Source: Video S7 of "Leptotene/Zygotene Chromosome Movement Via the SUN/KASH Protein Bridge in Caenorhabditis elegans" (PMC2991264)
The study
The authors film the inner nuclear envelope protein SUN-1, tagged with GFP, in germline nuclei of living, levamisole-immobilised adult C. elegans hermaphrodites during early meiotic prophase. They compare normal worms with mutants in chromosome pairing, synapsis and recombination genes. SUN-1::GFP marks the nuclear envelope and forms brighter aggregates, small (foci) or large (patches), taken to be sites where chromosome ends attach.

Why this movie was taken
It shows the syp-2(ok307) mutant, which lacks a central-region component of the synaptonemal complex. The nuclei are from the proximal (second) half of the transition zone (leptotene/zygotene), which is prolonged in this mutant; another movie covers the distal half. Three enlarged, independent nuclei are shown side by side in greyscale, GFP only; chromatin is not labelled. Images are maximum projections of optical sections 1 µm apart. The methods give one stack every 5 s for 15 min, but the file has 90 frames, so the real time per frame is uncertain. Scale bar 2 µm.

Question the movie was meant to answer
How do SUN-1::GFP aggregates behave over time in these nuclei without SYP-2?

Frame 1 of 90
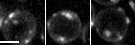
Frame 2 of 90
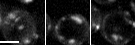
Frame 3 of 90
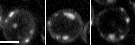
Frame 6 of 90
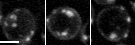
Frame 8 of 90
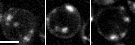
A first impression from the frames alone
An attachment cluster crosses almost pole to pole and ends at the largest cluster. The opposite patch starts on the far rim, crosses the face of the nucleus and reaches the large patch by frame 40, a projected path of roughly 3.5 µm. Most of its progress is in one direction, with a long stall around frames 21-31. Elsewhere in the movie clusters mostly shuttle back and forth. The small rim foci move much less, so rolling of the whole nucleus does not easily explain it. Without SYP-2, a persistent run toward the largest cluster could be random motion that happened to persist, travel along a polarised microtubule array, or attraction through linked chromatin.

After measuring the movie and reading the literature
Chromosome-end patch makes a stop-and-go quarter-turn trip
In one of three filmed worm germline nuclei lacking a chromosome-zipper protein, a cluster of chromosome ends shifted about a quarter turn in bursts and stopped beside the biggest cluster, a trip within the range the authors already plotted, and one that turning of the nucleus may have helped.

Two needed tests did not come out clean. Whether the patch moved by itself or with a rolling nucleus cannot be decided from these projections, and whether patches prefer the largest patch was tested only weakly, with this movie leaning against it.

Chromosome ends in early meiotic worm nuclei are attached to SUN-1 in the nuclear envelope and pulled from the cytoplasm. The first reader saw one patch in a syp-2 nucleus cross almost from pole to pole and end at the largest patch.

The journey is seen, once, in 1 of 3 nuclei: the patch can be followed from the lower rim to contact with the largest patch at frames 37-38. It was exaggerated. The nucleus drifted about 0.8 um upward. After correction net travel is 2.4 um in projection, about 92 degrees or a quarter turn, in bursts around a 15-frame stall with partial reversal; net over path is 0.44.

Rolling remains open. In frames 3-9 several markers shift together, but 8.5% of random shifts fit a roll as well. Over frames 9-37 a five-marker roll fits badly (about 2-4 px), yet if the faint companion focus is dropped, a continuous 62-degree roll fits to 1.3 px, and if it is relinked, to 1-3 px. The test has little power: 57 of 60 random end points fit at least as well as the true one. So I no longer accept the first reader's dismissal of rolling, nor do I think rolling is shown.

Is it aimed at the largest patch? Uncorrelated steps rarely do this (0.2-5% of simulations), but the patch was chosen afterwards. In this movie large changes in distance to the brightest patch were 1 approach and 3 departures; syp-3 gave 4 and 0. Excursions of 1.5 um or more occur in 3 of 3 nuclei here and 4 of 9 in the other moving genotypes, and in 0 of 3 when the SUN/KASH link is broken; these are not drift-corrected.

The source paper covers the behaviour in aggregate: short random moves with occasional longer ones, fusion and dispersal, and arcs of 20-150 degrees in this region and mutant. Its own formula puts this patch near 95 degrees. The nearest later paper reports syp-2 aggregates moving towards each other and long directional tracks; a review describes processive runs over small undirected steps.

I conclude that this is most likely a normal stop-and-go run that happened to end at the largest patch, perhaps helped by rolling. Motor pulling, chromatin links and depth are untested.

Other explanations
Whole-nucleus roll as the main cause: about 25% (raised from 5%). For: 62 deg continuous fit, rms 1.34 px, without the companion. Against: needs a 3 px centre shift or residuals up to 3 px; 57 of 60 random end points fit as well or better; fails if the companion is the focus first linked; a review says rotations like those in mouse were not observed in worms. Uncorrelated random walk: about 5%; simulations 0.2-5%. Attraction to the largest patch by linked chromatin: about 6%. For: the end point, adjacency to f90, S8 4 approaches to 0. Against: S7 1 approach to 3 departures, mean change +0.006 um. Fixed polarised microtubule track: about 4%, untestable here.

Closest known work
Nearest: PMC3591285 (Woglar 2013; opened): syp-2 aggregates show relative movement towards each other and splitting/fusion over almost the whole gonad, with long, directional tracks lost near the end. Same mutant and behaviour; the passages read do not single out the largest patch. PMC2991264 (source; opened): same movies, excursion range and fusion; no test of direction toward the largest patch. PMC6823321 (review; opened): processive runs (up to 2 um, 0.5 um on average, citing Wynne 2012) on top of undirected small steps; mouse-like nuclear rotation not observed. PMC3649994 (opened): same arc measure in spd-3. PMC3255982 (Wynne 2012): not available. PMC9908027: abstract only. Left as new: only that this single run ended at the largest patch, which has no support as a rule.

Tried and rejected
My first draft said rolling fails after frame 9; withdrawn. It rested on five-marker fits with an uncertain companion identity, and shorter spans (f9-16, f10-20, f12-20) had already fitted to under 2 px. Retests: more starts and no companion, continuous roll plus a null for f3-9, alternative companion, tight centre and power test. First circle fit was trapped by the crop edge, replaced in a check. Duplicate check negative in five movies. Approach test is weak: 61 windows in S7, 53 in S6, 16 in S8, 10 in S2. Seconds per frame unknown, so no speeds claimed.

